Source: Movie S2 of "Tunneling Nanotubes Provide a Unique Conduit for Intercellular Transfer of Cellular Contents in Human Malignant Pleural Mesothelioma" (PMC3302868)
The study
The authors grow human mesothelioma cell lines, and cells and tumour pieces from patients, and look for tunneling nanotubes (TnTs), which are thin actin-based extensions described earlier between other kinds of cell. They test which culture conditions and drugs change their number, what they are made of and whether material passes through them.

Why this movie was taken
It is part of the basic description of living cultures, and is a second example alongside Movie S1. It shows MSTO-211H cells, a line from a patient with biphasic mesothelioma, with no stain or fluorescent marker mentioned. The medium is as for Movie S1: RPMI with 2.5% fetal calf serum and 50 mM glucose; the Movie S1 cells were grown for 48 hours to partial confluence in 6-well plates. Single transmitted-light view through a round field, played in real time. The field shifts during the recording. No clock or scale bar is printed, and the magnification is not stated.

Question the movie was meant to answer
What do thin extensions between living cells look like, and how do they relate to the dish surface?

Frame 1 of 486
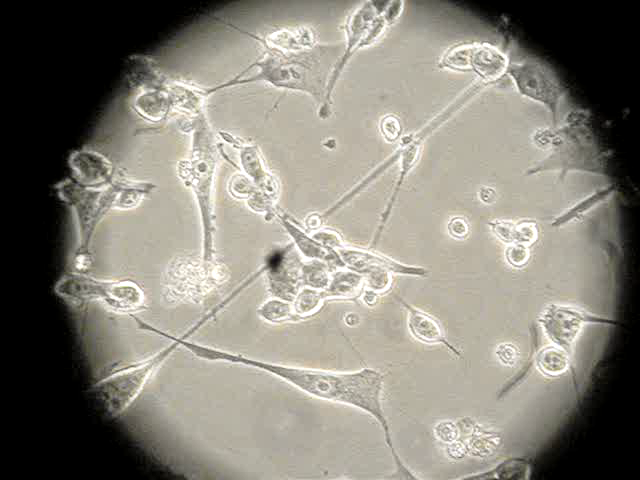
MSTO-211H cells come from a biphasic mesothelioma, and both cell shapes appear in this sparse culture: flattened, spindle or triangular cells with visible nuclei spread on the plastic, and rounded cells sitting singly or in clusters. The bright halos suggest that the rounded cells stand taller and hold the dish less firmly; some may be dividing, newly detached or dying. One granular, vesicle-filled mass beside a long process is probably a degenerating cell.

Attached cells pull on the substrate through actin and adhesions, so many processes here, including the broad tapering arms of the spindle cells, are probably ordinary protrusions or tails. A tunneling nanotube, as described in other cells, is a thin actin-based bridge that joins cells while hanging free of the substrate. The best candidate is the very long, straight strand running from the rounded pair near the upper rim toward the central cluster. Its pale, double-edged, blurred look fits a strand above the focused cells. A sharper, nearly collinear strand reaches a tapered cell at the opposite rim, but the cluster and a dark spot hide whether the two are continuous.

One frame cannot show height, actin content or an open channel. Focus changes, and whether the strand moves with the cells when the field shifts, will test suspension and attachment.

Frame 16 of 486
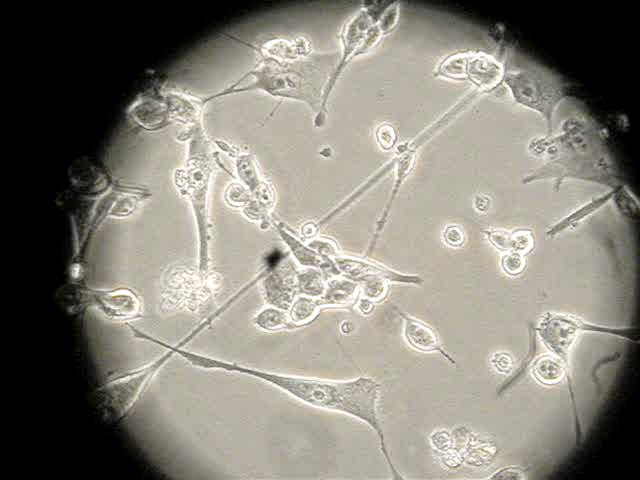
The mesothelioma cells and their extensions keep their arrangement over these 15 frames. Rounded cells, spindle cells and most processes shift together as the view moves, so this is not migration. That stillness is expected in so brief a real-time interval, because actin-driven protrusion and crawling usually become obvious over minutes.

The long strand moves with the rounded pair and central cluster without visibly bending or lagging, so it belongs to the specimen. Its straightness probably reflects tension between anchored ends, but a substrate-bound process, or even a fibre or scratch on the plastic, would move the same way during such a slow drift. Shared drift therefore cannot by itself test suspension or cell attachment; focus changes, or a lag behind the cells when the dish moves suddenly, would be better tests.

The dark spot stays behind while the cells move, so it is probably dirt in the optics. The sharper strand now seems to run past it to the cluster's edge, although its route through or over those cells remains hidden.

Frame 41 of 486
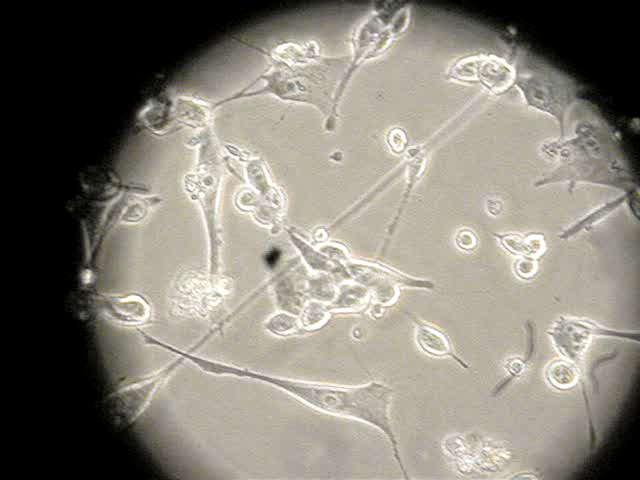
The mesothelioma cells again hold their shapes and contacts, and no process visibly grows, retracts or breaks. They slide together as the view moves. Two apparent extensions do not belong to them: the curved filament near the rim and the dark rod that seemed to leave the cell with the rounded neighbour stay behind with the dirt, so a small rounded cell now overlaps the rod.

The strand from the tapered cell does travel with the cells, and clear of the dark spot it can be followed to the cluster's edge, nearly in line with the strand from the rounded pair. That strengthens the case for one long bridge, though its crossing at the cluster stays hidden.

The latest image is softer: cluster cells lose detail, and the lower strand turns paler and double-edged near them. A slight focus change probably explains this, but since cells and strand blur together, it cannot yet show suspension.

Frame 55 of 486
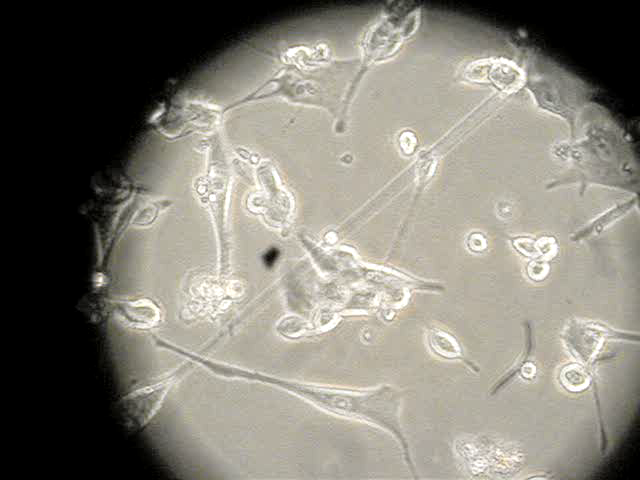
The mesothelioma cells keep their shapes and contacts; what changes is the focal plane, and it gives the first useful evidence about height. Between the tapered cell and the cluster, the strand turns from a fairly crisp line into a pale pair of edges. The spindle cell's arm, which crosses it, stays dark and well defined, so the strand probably lies at a different level from this spread, presumably attached process. That revises the earlier view that cells and strand simply blur together.

The evidence is not decisive: thin structures lose phase contrast faster than thick ones, and the beaded process reaching the cluster fades too.

Toward the rounded pair, the strand was already double-edged and now shows as two fine, well-separated lines. These are more likely defocus fringes of one strand than two parallel tubes. The stronger doubling at this end would fit a strand that rises from the flat tapered cell toward the taller rounded cells, though a tilted dish or a scratch at another depth remains possible.

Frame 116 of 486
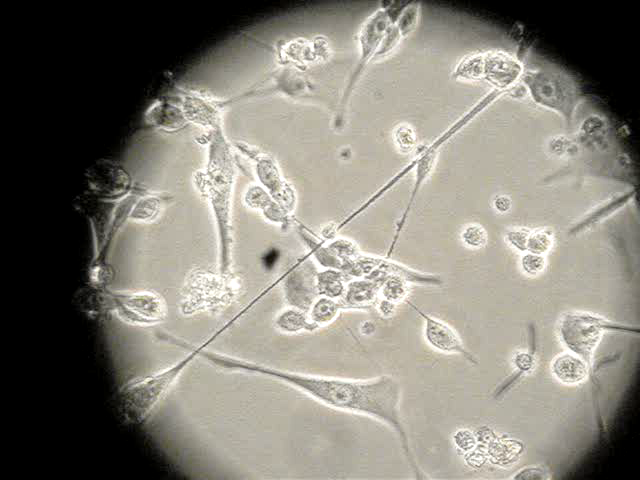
The tapered cell and the rounded pair now appear to be joined by one long strand held above the dish, passing over the spindle cell's arm and the corner of the central cluster. As the focal plane moves, the strand's pale double edges close into a single dark line, first near the tapered cell, then past the cluster; near the rounded pair it is still slightly doubled. Rounded cells gain internal detail over the same interval, while the spindle arm's tip and a flat spread cell fade, so focus is rising from the substrate. The order supports a strand that slopes upward to the rounded pair, probably straight because it is under tension.

This makes the scratch suggested earlier unlikely. The tapered cell narrows smoothly into the strand, which favours a cellular extension over a stray fibre, but actin content and an open channel remain untested.

A fine thread between the cluster and a small spindle cell also becomes visible, more likely brought into focus than newly grown.

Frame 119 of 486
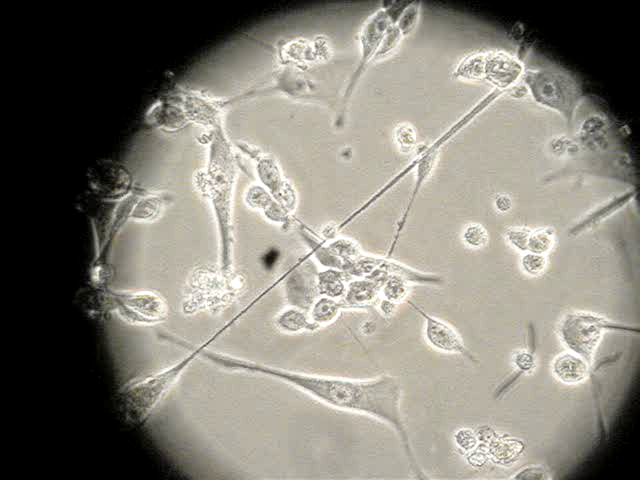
The mesothelioma cells do not visibly change over these three frames: no process grows, retracts or breaks, and the long strand stays straight between the tapered cell and the rounded pair. In real time this is a fraction of a second, far too short for actin-driven remodelling, so it says nothing about how long the strand lasts.

The granular mass beside the long process now resolves into many small, round, bright bodies. They sharpen abruptly across the view, so this is focus or video quality rather than new blebbing, but the texture fits the earlier reading of a degenerating cell, probably breaking into blebs or vesicles.

The strand also crosses a small spindle cell between the rounded pair and the cluster, which earlier notes left out. It keeps its line there, as expected if it passes overhead, though light contact cannot be excluded. Its end near the rounded pair remains doubled, consistent with a different height there.

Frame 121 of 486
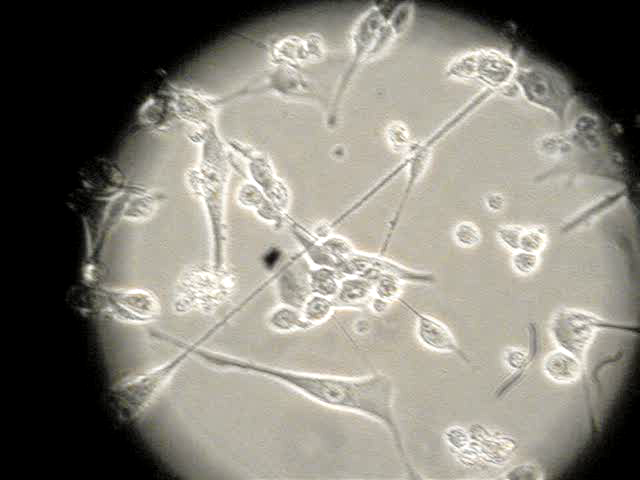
The mesothelioma cells and their bridge do not visibly change: no process grows, retracts or detaches, and the long strand keeps its course as the whole culture shifts by about the width of a thin process. It stays straight, without visible lag behind its end cells, as expected of a taut strand held at both ends, though a substrate-bound one would do the same.

The strand's paler, broader look is not a new change in height or thickness. Granules and vesicles smear along the direction of this shift while the stationary dirt stays crisp, so this is motion blur. It widens the strand, which lies across the smear, and largely spares the spindle cell's arm and the thread from the cluster to the small spindle cell, which run more nearly along it. The doubling used at frame 55 to infer height is a different effect: it had already opened over the nearly motionless frames just before, so that evidence stands.

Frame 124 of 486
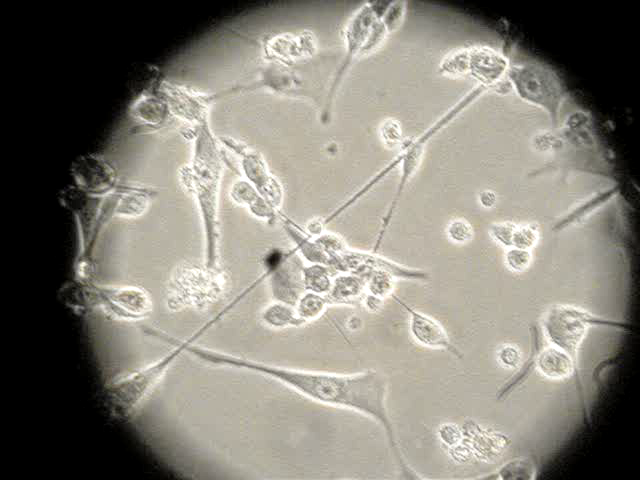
The mesothelioma cells show no growth, retraction or detachment over this fraction of a second; they keep their shapes and contacts while the view carries them together. The long strand stays straight between the tapered cell and the rounded pair, and it sharpens into a thin dark line as the vesicles lose their smear, which confirms that its paler, broader look at frame 121 was motion blur.

The stretch approaching the rounded pair still shows two edges without that blur. This supports a strand that changes height along its length, probably rising toward the taller cells, although a broader process at that end could look similar. Where the strand crosses the spindle cell's arm, both are fairly sharp, so any gap there is probably small.

A much fainter thread leaves the cluster's lower edge toward the broad spindle cell and can now be followed for a shorter distance. Fading contrast explains this better than retraction, so whether it joins the two remains unknown.

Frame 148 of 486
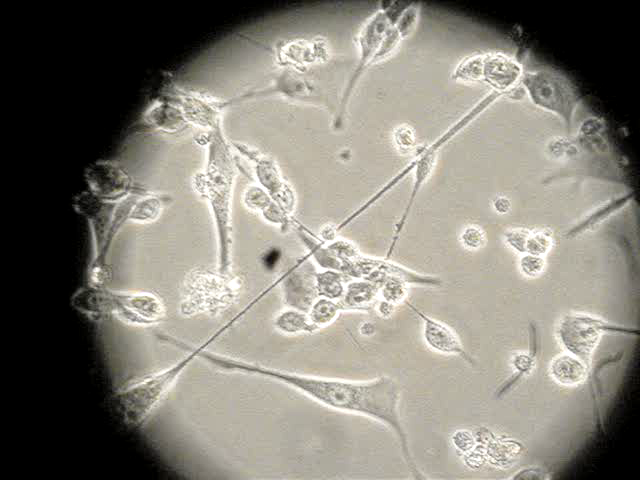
The long strand can now be followed almost without interruption from the tapered cell to the rounded pair, which strengthens the reading that one bridge spans them. The shifting view has carried it clear of the stationary dark spot, and at the cluster's corner its line appears to continue over the edge of the cells without a kink. A strand gripped by those cells would probably be bent or branched there. However, it meets the process from the neighbouring beaded group at this point, so light contact or a junction remains possible.

The mesothelioma cells otherwise keep their shapes and contacts, as expected over about a second. The small round cell did not approach the dark rod; it was carried onto it by the shift. The rounded cell near the rim darkens probably because a shadow overlies it, not because it is blebbing. The strand stays doubled toward the rounded pair, so whether it rises or broadens there is still open.

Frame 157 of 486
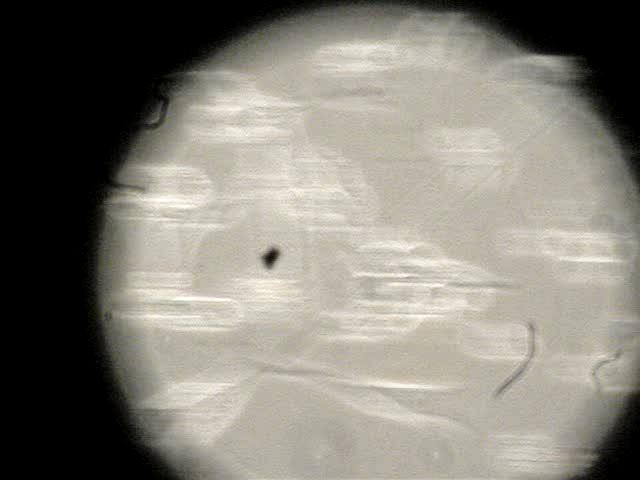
The mesothelioma cells and their bridge come through an abrupt back-and-forth shift of the dish with no visible change. The current smear is motion, not cell loss: the strand nearly vanishes because it lies across the sweep, while the spindle cell's arm, lying more nearly along it, persists. Between the sweeps, the strand is again straight and continuous from the tapered cell to the rounded pair, and its middle strays from its resting line by less than half its own width, so it did not break or visibly slacken. That fits firm anchorage at both ends but does not prove suspension: these jerks are short, and even the granular mass barely leaves its process tip.

The rounded cells also keep their places beside their neighbours, even the isolated ones. They are probably still anchored, which weakens the earlier suggestion that some had newly detached.

The shift briefly brings the whole tapered cell into view, a broad, spread body narrowing into the strand, which supports a cellular origin. A faint thread also appears between a rounded cell and the adjacent group near the rim, probably revealed as the cells left the shadow rather than newly formed.

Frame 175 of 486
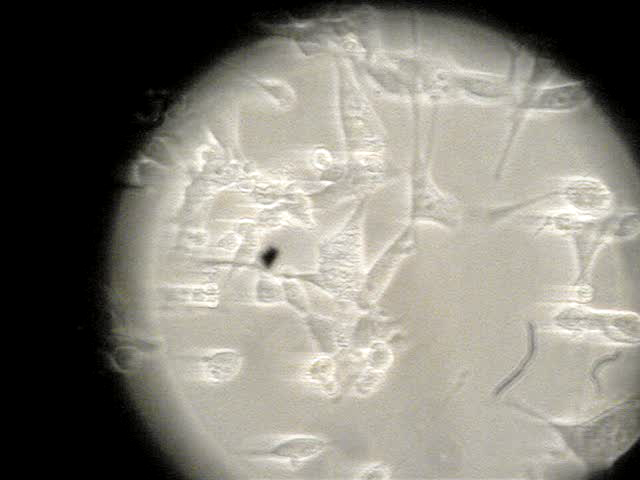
The bridge leaves the view unbroken: the culture is carried sideways, taking the strand out beyond the rim, while the cells themselves do not visibly remodel. Before that move, the strand ran straight from the tapered cell to the rounded pair, so it survived the earlier abrupt shift too. The faint thread between the rounded cell and the neighbouring group also persists, which supports a real specimen structure, though its composition is unknown. With the dirt briefly aside, the long process is seen to reach the granular mass, rather than merely lying beside it.

The rounded cell with its small neighbours has travelled across to the opposite rim, and the large spread body below it is probably the tapered cell. Beyond them, granular and spindle-shaped cells form a more crowded, interconnected patch, some sending out long, narrow processes. The bridge therefore spans open ground near a denser area. Residual smear still makes individual contacts here unreliable.

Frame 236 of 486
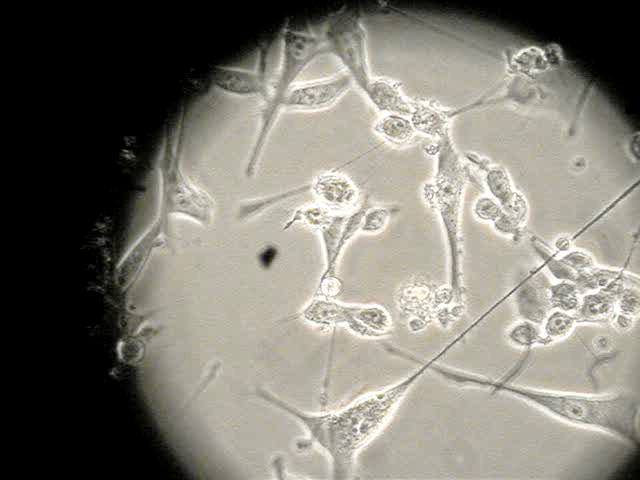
The tapered cell keeps its bridge through two more fast sweeps of the dish, which carry the denser patch in and out of view. Back in view, it is a broad, vesicle-rich, many-armed body, which confirms the earlier identification, and it narrows smoothly into one thin strand that crosses the spindle cell's arm and the cluster's corner, then leaves the view toward the rounded pair.

The strand does not quite stand still. Just after each stop its visible stretch is displaced sideways by up to most of its own width, swings to the other side and comes back within about ten frames, while the cell bodies hold their places. A span held off the plastic and pushed by moving medium would do this. The shift is small, and the middle of the span is partly out of view.

The granular mass responds far more. It is thrown outward the way the cells were carried, uncovering small rounded bodies at the tip of the long process, swings back past that tip, then outward again. Loose, tethered material would do this, which supports a dying cell or debris and shows that the medium keeps moving after the dish stops.

The thread joining the rounded cell to its neighbouring group is now crisp, and another thin, slightly beaded thread runs from a nearby cell pair to the tapered cell. Both may be shorter bridges, but their height is untested.

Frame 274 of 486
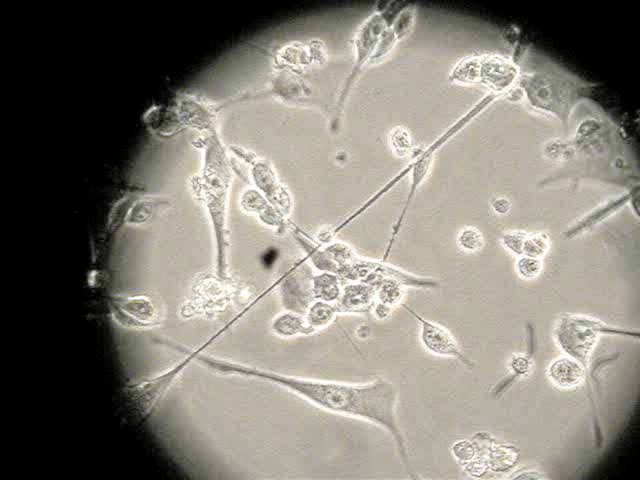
The bridge bows and then swings about its resting line after another violent sweep of the dish, direct evidence that its span hangs free of the substrate while both ends hold. When the cells reappear (frame 257), the middle of the strand is displaced sideways by nearly twice its own width, about a hundredth of its length, and less toward the tapered cell and the rounded pair. It crosses to the other side by frame 262, and the swing returns about every ten frames, shrinking each time. The long process, the spindle cell's arm and the beaded thread from the small spindle cell to the cluster hold their places, so this is not movement of the dish.

The granular mass swings with much the same rhythm and in the same direction, stretched outward the way the cells were carried, then past its process tip, then out again, while the small rounded bodies at that tip stay put. Sloshing medium probably drives both, because so thin a thread should follow the flow around it rather than ring on its own. The small bow suggests a strand under tension; the mass is only loosely tethered, as expected of a dying cell or debris.

Toward the rounded pair the strand stays broad and double-edged, although nearby cells are sharp, so real thickening at that end deserves as much weight as rising out of focus. The beads on the other thread show no resolvable transport.

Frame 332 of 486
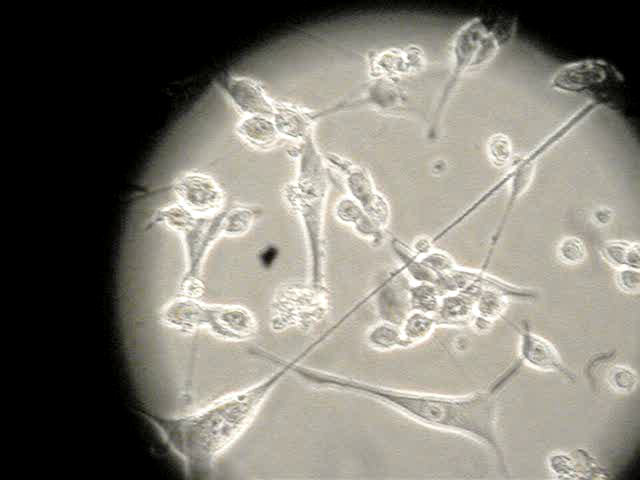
The bridge bows and swings again after a further fast sweep of the dish, with its attachments intact, and the cells do not visibly remodel over these few seconds. As the cells come to rest its middle is displaced by more than its own width (frame 295), overshoots to the other side by frame 299 and dies down within about twenty frames, while the spindle cell's arm and the beaded thread from the small spindle cell to the cluster barely move. The granular mass swings about its process tip over the same frames and settles back. A repeatable swing with fixed ends supports a suspended, tensioned strand pushed by moving medium.

The strand then runs straight from the tapered cell's body to the rounded pair, now in shadow. Its broad, double-edged look near the pair persists although that end has moved to the rim, so it belongs to the strand rather than to one part of the optical field; thickening or a different height could still explain it.

Two dark lines mislead: the stationary rod now seems to link the small and broad spindle cells, and at the rim another stationary line lies across the tapered process of the large rounded cell. That process, like the thin thread to the neighbouring group, travels with the cell. The beaded thread from the nearby pair fades near a small bulb close to the tapered cell, probably through focus, since it could be followed past the bulb before.

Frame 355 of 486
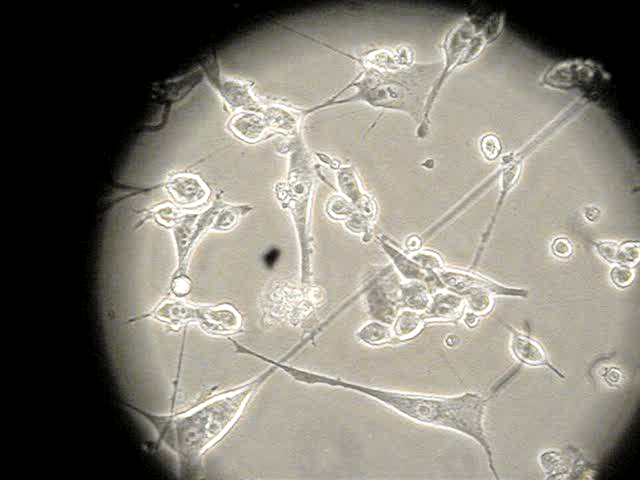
The long bridge is suspended above the dish, and this focal sweep gives the clearest optical evidence so far, in agreement with its swinging after the sweeps. As the focus drops to the substrate, the flat cell near the upper group gains a crisp outline and nucleus, and the spindle cell's arm sharpens. Meanwhile the strand spreads from a dark line into a pale band with two edges. The band stays narrow and dark where the strand leaves the tapered cell and widens toward the rounded pair, so the strand probably climbs from a spread cell to taller ones. Because the doubling grows with defocus, height explains most of it, though some thickening remains possible. The granular mass blurs too, consistent with loose material above the plastic.

The beaded threads from the small spindle cell and the nearby pair sharpen with the flat cells, so they probably lie near the dish, which fits the stillness of the first while the bridge swung. The second again runs clearly past its bulb to the tapered cell. The process beside the large rounded cell also sharpens and follows that cell, as a real extension should.

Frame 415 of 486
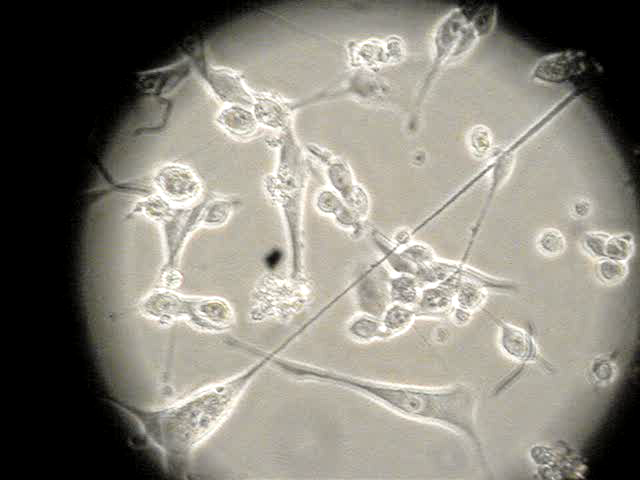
The long bridge slopes upward from the tapered cell to the rounded pair, above the flattest cells. The strand first spreads further into a faint band, then quickly closes into a dark line around the cluster and tapered cell as focus rises, while its rounded-pair end closes last. Meanwhile the flat upper cell and the spindle cell's arm tip blur, and rounded cells and the granular mass gain detail. Because the doubling near the pair nearly disappears, height explains much of it, but not all: even at its sharpest the strand is about twice as wide near the pair as along its thin part, widening steadily beyond the cluster. It therefore probably also tapers, as a process drawn out from the pair's side might.

The thread from the large rounded cell to the neighbouring group sharpens briefly midway and then fades, so it too is probably suspended, but lower. The thread from the nearby pair to the tapered cell fades with the flat cells, consistent with lying low. The small spindle cell's beaded thread instead stays visible up to the cluster's edge, so it probably climbs there rather than lying wholly near the dish, as suggested at frame 355. Actin content and an open channel remain untested.

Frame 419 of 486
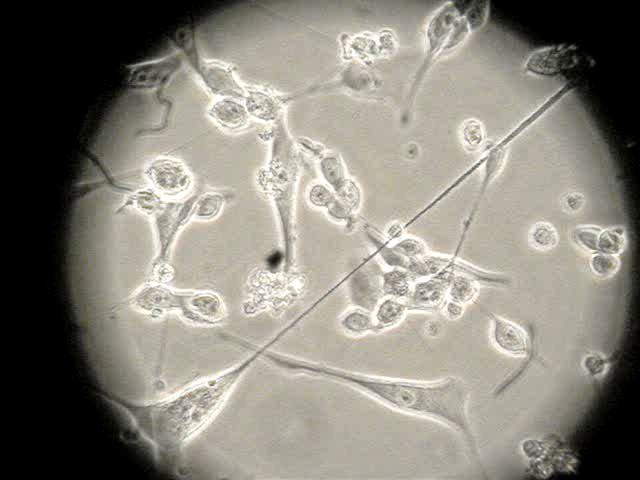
The bridge holds its straight, unbroken course from the tapered cell to the rounded pair, and the mesothelioma cells do not visibly remodel in this fraction of a second; the culture only drifts with the dish. The strand is now a crisp dark line over the spindle cell's arm and the cluster's corner, while its rounded-pair end stays broader. That end may still lie slightly out of focus or be genuinely thicker.

The thin thread from the large rounded cell toward the neighbouring group becomes visible again, in the same line as before. It had therefore lost contrast rather than retracted. A small drop in focus could restore it, since a flat cell near the rim also regains its nucleus, but the granular mass sharpens too, so better video detail probably contributes and this adds little about height.

The line beside the large rounded cell again moves with it while the curved filament and dark rod stay put, supporting its reading as a real process.

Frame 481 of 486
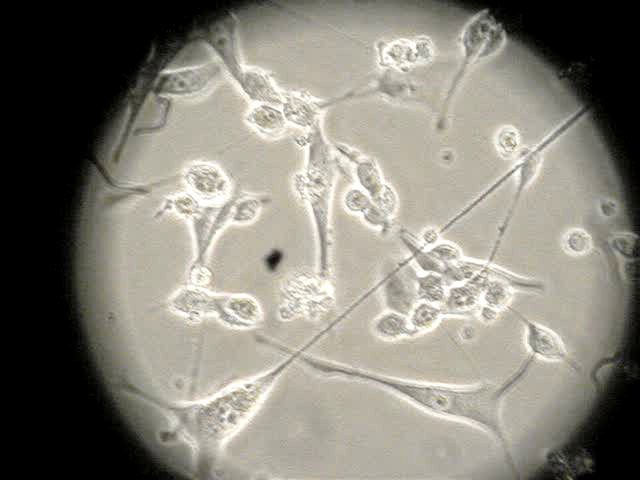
The long bridge withstands one more fast sweep of the dish, and it swings again as the cells come to rest: its middle is displaced to one side at frame 446, to the other at frame 449 and back by frame 454, each time by about its own width or less, then settles. The beaded thread from the small spindle cell to the cluster largely holds its place over these frames, so the swing belongs to the bridge. The granular mass is again caught displaced from its process tip, leaving the small rounded bodies there exposed, swings back past the tip and settles, like loose tethered material. Moving medium probably drives both.

The mesothelioma cells do not visibly remodel, and the strand afterwards runs straight and unbroken from the tapered cell over the spindle cell's arm and the cluster's corner. The rounded pair now lies beyond the rim, so its attachment is not seen, but the return to a straight line suggests that the strand is still held under tension there.

The faint thread between the cluster's lower edge and the broad spindle cell is again visible, which supports lost contrast over retraction at frame 124, though its far end remains unresolved. The dark rod again seems to join the two spindle cells but stayed put through the sweep, so that contact is false.

The movie shows a durable, suspended connection; actin content and transport remain untested.

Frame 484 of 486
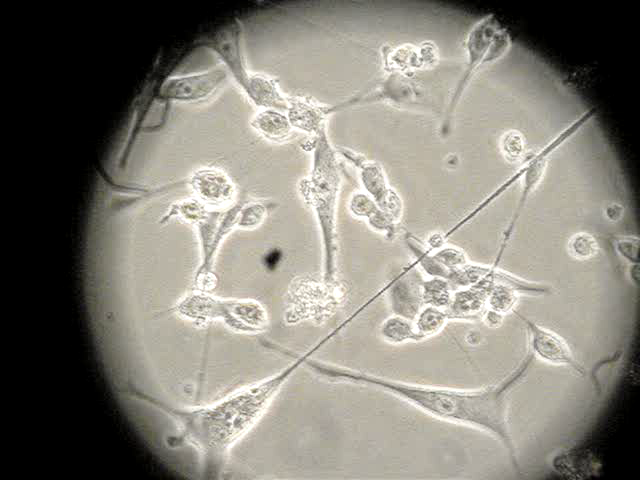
The mesothelioma cells do not visibly remodel in this fraction of a second; the culture drifts by less than a cell's width, with the granular mass now settled on its process tip. The bridge stays straight and unbroken and sharpens into a dark line, while its far end remains broader. The granular mass also gains detail as the thin thread from the large rounded cell nearly vanishes. A slight rise in focus would fit a thread lying lower than the strand, but video quality may contribute.

The two structures beside the large rounded cell are easy to tell apart here. A dark, curved line stays put like the dirt, while the cell's own paler process travels with it and passes beneath or across that line. The hooked line beside the flat upper cell also stays put, so it is not an extension of that cell.

